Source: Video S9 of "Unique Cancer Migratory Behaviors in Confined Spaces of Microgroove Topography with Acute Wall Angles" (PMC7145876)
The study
The authors culture human mammary epithelial cells (normal MCF10A, non-invasive cancer MCF7, invasive cancer MDAMB231) on fibronectin-coated PDMS with grooves 100 µm wide and 40 µm high. Wall angles range from 60 to 120°. They track motility by time-lapse and alter myosin II activity with drugs.

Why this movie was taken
It belongs to the drug experiments. It shows invasive MDAMB231 breast cancer cells in medium with 0.1 nM calyculin A, used here as a myosin II enhancer, on a substrate with an acute-angle wall (the exact angle is not given for this movie). No fluorescent marker is described; the image is grey-scale transmitted light, 10× objective. Single panel. Imaging began about 24 h after seeding, one frame every 5 min; the printed clock runs from 0:00 to 10:30 (h:min). Scale bar 100 µm.

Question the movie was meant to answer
How do invasive cancer cells move and what shape do they take near an acute-angle groove wall when myosin II activity is raised?

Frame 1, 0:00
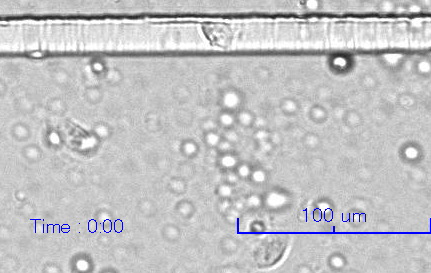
Three MDAMB231 cells sit on or near a groove wall, apparently as separate individuals, as expected of an invasive, mesenchymal-like line that usually forms only weak cell-cell contacts. Such cells normally crawl by pushing out actin at the front, gripping fibronectin through integrins, and using myosin II to pull on those adhesions and retract the rear. Calyculin A inhibits the phosphatases PP1 and PP2A, so myosin light chain should stay more phosphorylated and contractility should rise. At this dose that is not assured: in breast cancer lines including MDA-MB-231, up to 1 nM left several other phosphoproteins unchanged, although myosin light chain was not tested (PMC3496997). The experiment asks whether extra tension changes cell shape and the ability to travel along, or cross, the sharp bend where wall and flat surface meet.

After about a day of attachment, one cell lies on the wall, the striated strip between two dark edges, and is compact and angular, roughly 15 µm across, with its body reaching across most of the strip. On the flat surface, one cell is irregular and granular, while another has a smooth, curved margin that could be either a broad front or a taut rear. The smaller round bright bodies are probably marks on the substrate or stuck debris rather than spread cells. A single frame cannot show direction, speed or a drug effect.

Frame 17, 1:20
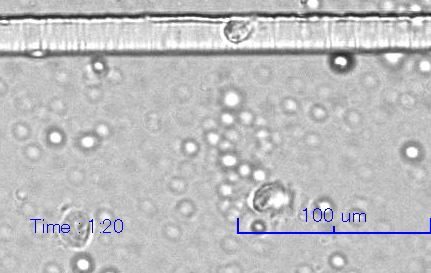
The two cells on the flat surface crawl fast and keep turning, while the wall cell shuttles along one edge. On the flat, one cell loops round through at least 90 µm of path and ends only about 30 µm from its start; the other heads away from the wall, weaving. Broad, thin margins come and go around their compact bodies, so protrusion and rear retraction are cycling within minutes and adhesions are probably short-lived. The looping cell first moves away from its smooth, curved margin, so that margin was trailing and is probably the contracting rear. Calyculin A has evidently not locked these cells in place, though with no untreated cells in this movie their speed cannot be credited to the drug.

The wall cell rounds up and advances about 15 µm by 0:20, slips back as far by 0:35, then advances nearly 30 µm, stretching into a wedge at 1:05, before it rounds and retreats more than 20 µm by 1:15. It never leaves the strip, suggesting that the edge guides it along one axis without fixing its polarity. The bright bodies stay put as cells pass, so they are not cells.

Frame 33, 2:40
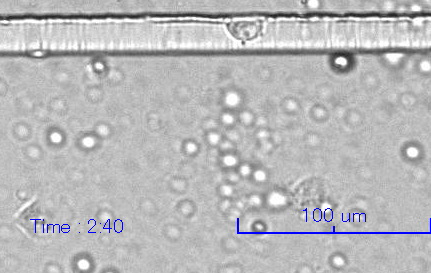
All three MDAMB231 cells stay motile, but their polarity does not last, so they cover ground with little net progress. The central flat cell sends a ragged, probably actin-rich front toward the wall and jumps about 16 µm between 1:35 and 1:45. It still has that front at 2:00, with a smooth rear, but by 2:15 it has turned aside, and it ends flattened, granular and slow. The other flat cell reverses its drift away from the wall. By 2:40 its smooth margins meet in a point that probably marks the contracting rear, like the trailing margin seen earlier.

The wall cell swings along the strip, turning at 1:30, 1:40 and 1:50 with about 17 µm between turns. At 1:40 it rounds against the lower edge without crossing, and it spans the strip again at 2:15. It then makes a long retreat of about 30 µm between 2:05 and 2:20, returns almost as far by 2:40, and finishes as a dome broadly spread along the upper edge. This supports edge guidance without fixed polarity. Myosin-driven retraction probably alternates with respreading, but the drug's share cannot be judged here.

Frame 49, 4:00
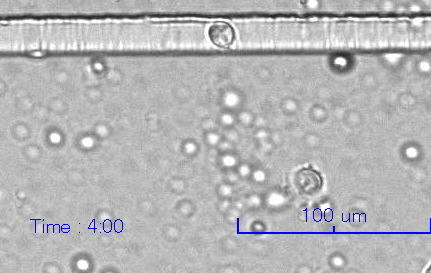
The MDAMB231 cells keep crawling, but they re-polarise so often that the motion mostly cancels. The central flat cell pushes a broad ragged front away from the wall by 2:55, turns along the wall axis, then reverses, covering 25–30 µm between 3:20 and 3:35. By 3:45 its front faces the wall, with a smooth rear behind. It then rounds up, only about 5–7 µm from its start after more than 100 µm of path. The other flat cell moves away from its pointed end, reverses by 3:05 with a lobed outline, and leaves view by 3:35. Its smooth margin trailed on the outward move, which strengthens the reading of that margin as the contracting rear.

The wall cell swings back and forth along the strip by 14–29 µm, the longest between 3:35 and 3:55, and ends rounded, about 14 µm across, without leaving it. Rounding probably means actomyosin tension has briefly outpaced adhesion; early mitosis is possible, but the wall cell has rounded and respread before. Calyculin A could favour rounding, though this movie holds no control. A fourth cell's margin is probably just entering at the lower corner.

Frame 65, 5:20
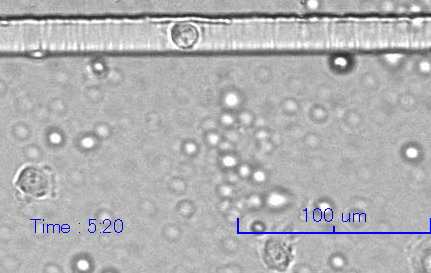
The MDAMB231 cells keep cycling between spreading and contraction, and the wall cell's repeated respreading makes the mitosis raised at 4:00 unlikely. By 4:15 it has opened from a sphere into a ragged wedge held against the upper edge. It then shuttles 11–12 µm each way, jumps about 20 µm between 4:45 and 4:55, recoils about 15 µm, swings out almost 20 µm again by 5:10 and back 15 µm, and is round by 5:20, still undivided and on the strip. Probably actomyosin tension repeatedly outpaces short-lived adhesions, which then re-form.

The central flat cell edges toward the wall with a ragged margin, contracts to a smooth oval at 4:40, then flattens broadly at 4:55. It zigzags away, ending some 35 µm farther from the wall, its largest net progress in several intervals.

Another cell noses in and out at the side of the view from 4:35, shows a smooth margin at 4:55 and is gone at 5:05. It returns lobed all round at 5:10, and by 5:20 has moved farther in with its ragged side leading, supporting smooth as rear. The corner cell is confirmed, though either newcomer could be the one that left earlier.

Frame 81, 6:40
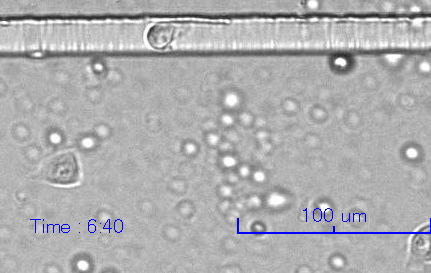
The MDAMB231 cells keep contracting, respreading and re-polarising, and the wall cell still gains little ground. It moves about 25 µm along the strip by 5:35, touching the lower edge, then returns about 22 µm by 5:45. Two further round trips follow, each of roughly 17–27 µm. At 6:30 a broad, probably actin-rich margin spreads in the direction of retreat, and five minutes later the body has rounded up about 18 µm that way, so protrusion seems to precede body movement. By 6:40 its ragged side faces the opposite way, so its polarity has probably flipped again.

The newcomer on the flat stretches into a spindle by 5:45, then alternates between two states: compact and lobed at 5:55, 6:05 and 6:15, thin and spread at 6:00 and 6:10. The lobes may be blebs, which would fit high cortical tension, although ruffles could look similar. Because they vanish and return within ten minutes, the cell is probably repeating one spreading-contraction cycle. By 6:40 it is a wedge with two smooth, taut sides and a ragged taper, only about 19 µm from its start.

The central flat cell rounds up, respreads and leaves view by 6:00; the corner cell hovers at the margin.

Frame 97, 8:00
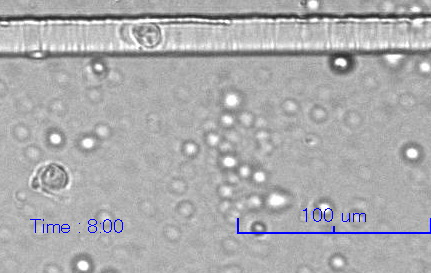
The MDAMB231 cells still swap front for rear within tens of minutes, so vigorous movement gives almost no displacement. The wall cell travels about 24 µm toward its ragged side by 7:00, falls back 15 µm by 7:10, then advances 20 µm by 7:20. At 7:25 a thin margin spreads on its trailing side, and by 7:30 the body has backed off about 11 µm. A broader margin spreads there at 7:45, the body rounds up about 15 µm that way five minutes later, and a thin margin again leads at 8:00. A new, probably actin-driven front thus seems to form before the body reverses.

The flat cell covers well over 100 µm but ends about 10 µm from its start. It alternates between lobed and compact (7:05, 7:15, 7:25, 7:35) and thin and spread (7:10, 7:20, 7:30, 7:40), an apparent 10-minute cycle that sampling every 5 minutes cannot separate from a faster one. Its body shifts mainly as it contracts, often away from a smooth, taut margin, so contraction probably hauls it forward step by step. Lobes around the contracted body suggest pressure-driven blebbing, though individual blebs are not resolved. The corner cell leaves view by 7:45.

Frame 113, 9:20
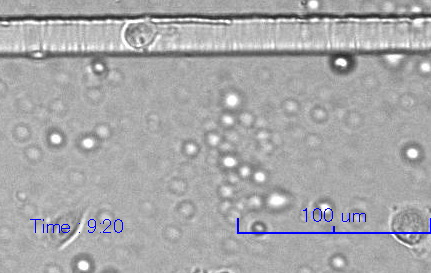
The wall-bound MDAMB231 cell keeps reversing between opposite fronts. A thin margin already spread on one side at 8:00, and the body moves about 14 µm that way by 8:10. It then swings back and forth along the strip by about 16–27 µm, with faint margins often preceding the turns. By 9:05 it is drawn into a spindle along the upper edge with both ends extended, probably competing fronts. At 9:10 one end carries the broader thin sheet, and by 9:15 the body has rounded up about 16 µm toward it. A new ragged protrusion then appears on the opposite side by 9:20, so the winning front lasts only minutes and net progress is about 5 µm.

The flat cell also oscillates but ends about 26 µm farther from the wall. It is lobed at 8:25, 8:50, 9:05 and 9:15 and thin in the frame after each, the last with a taut edge, so the lobed phase is reversible and recurrent.

A larger, granular cell about 20 µm across creeps in from 8:40, a faint thin margin spread ahead of its smooth, rounded body. Another ragged cell appears at the lower margin.

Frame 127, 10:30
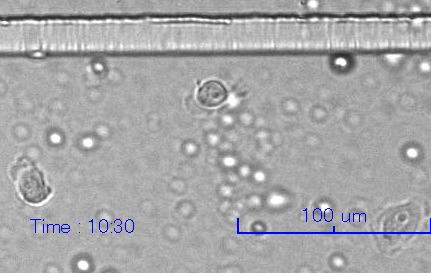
The wall-bound MDAMB231 cell finally leaves the wall: after ten hours on the strip, it crosses the lower edge onto the flat surface, led by a protrusion. It first shuttles along the strip as before, by about 15–20 µm. At 10:00, with its body still on the strip, it spreads a broad thin sheet about 12 µm ahead and a few micrometres past the lower edge. By 10:05 the body has moved about 20 µm across the bend and lies just beyond it, nearly spherical behind the sheet. A front that grips the flat surface, followed by contraction that pulls the body over, would explain this. It pauses while thin margins spread on one side and then another, and moves about 10 µm farther off by 10:30, still round with thin protrusions on two sides. The edge therefore guides this cell but does not confine it.

The smaller flat cell moves toward the wall, becomes lobed at 10:10 and 10:20, then re-polarises sideways. The larger cell rounds up at 9:25, 9:40 and 9:55 and flattens again within five minutes each time, undivided, its nucleus distinct at 10:30, so these roundings reflect contraction rather than mitosis. With no untreated cells in view, calyculin A's contribution remains open.

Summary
MDAMB231 cells crawl by coupling actin-driven protrusion to integrin grip and myosin II contraction. Here that cycle ran vigorously, but polarity kept flipping. The wall cell was angular at 0:00, a dome spread along the upper edge at 2:40, round at 5:20, and round with a thin margin to one side at 8:00. For ten hours it shuttled along the strip in swings of roughly 10–30 µm, repeatedly rounding and respreading without dividing: about 870 µm of path, or 87 µm per hour, for almost no net movement. Thin margins often spread on the trailing side before it reversed (7:25, 7:45), and at 9:05–9:10 it was stretched between two extended ends before one won. At 10:00 it spread a thin sheet over the lower edge, by 10:05 its body had followed, and by 10:30 it sat on the flat surface, rounded but with thin protrusions. Flat-surface cells also looped and reversed, alternating between thin, lobed and rounded shapes. Probably, tension repeatedly outpaced short-lived adhesions, which then re-formed. Smooth, taut margins usually trailed.

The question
The movie answers this partly. Near the wall, one cell stayed compact, often round, moved back and forth along the strip (2:40, 5:20, 8:00), then crossed the lower edge (10:00–10:05). The bend biased movement along the wall without being an absolute barrier. In the companion movie of untreated MDAMB231 cells at an acute wall, two cells ran one way along the edge at roughly 90–100 µm per hour, also with rounded bodies behind a thin front, and one left the edge after about three hours. With blebbistatin, one followed cell moved one way for over three hours at about 80 µm per hour, behind a long thin extension. The clearest difference with calyculin A is therefore lost persistence, not lost speed, rounding or edge crossing. This rests on one or two chosen cells per condition. Raised myosin activity itself is not shown: there is no myosin readout, and up to 1 nM calyculin A did not raise several other phosphoproteins in MDA-MB-231 cells (PMC3496997). The view does not establish whether the lower edge is the top or bottom of the groove.

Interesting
First, reversals followed a second front: margins appeared on the trailing side before the body backed off (7:25–7:30, 7:45–7:50), and two ends competed at 9:05–9:10. Excess contractility may weaken the dominance of one front. Confidence is moderate, as five-minute sampling could miss earlier retraction. Fast imaging of labelled actin, myosin light chain and paxillin would show the order.

Second, a thin sheet reached past the edge before the rounded body crossed (10:00, 10:05). Crossing may depend on a front gripping the second surface rather than on a compact, detached body. Confidence is low, from one event. Confocal z-stacks of many crossings, with and without calyculin A or blebbistatin, could relate front placement to success.

Third, a flat cell switched between lobed and thin on successive frames (7:05–7:40), shifting about 14 µm when it contracted but only 5 µm when it spread. This could be a regular spreading-contraction cycle, with blebs in the contracted phase. Confidence in the alternation is good; its true period is uncertain at this sampling, and ruffles look similar to blebs. Second-scale imaging of membrane and actin could distinguish actin-free blebs, and myosin inhibition should suppress them.

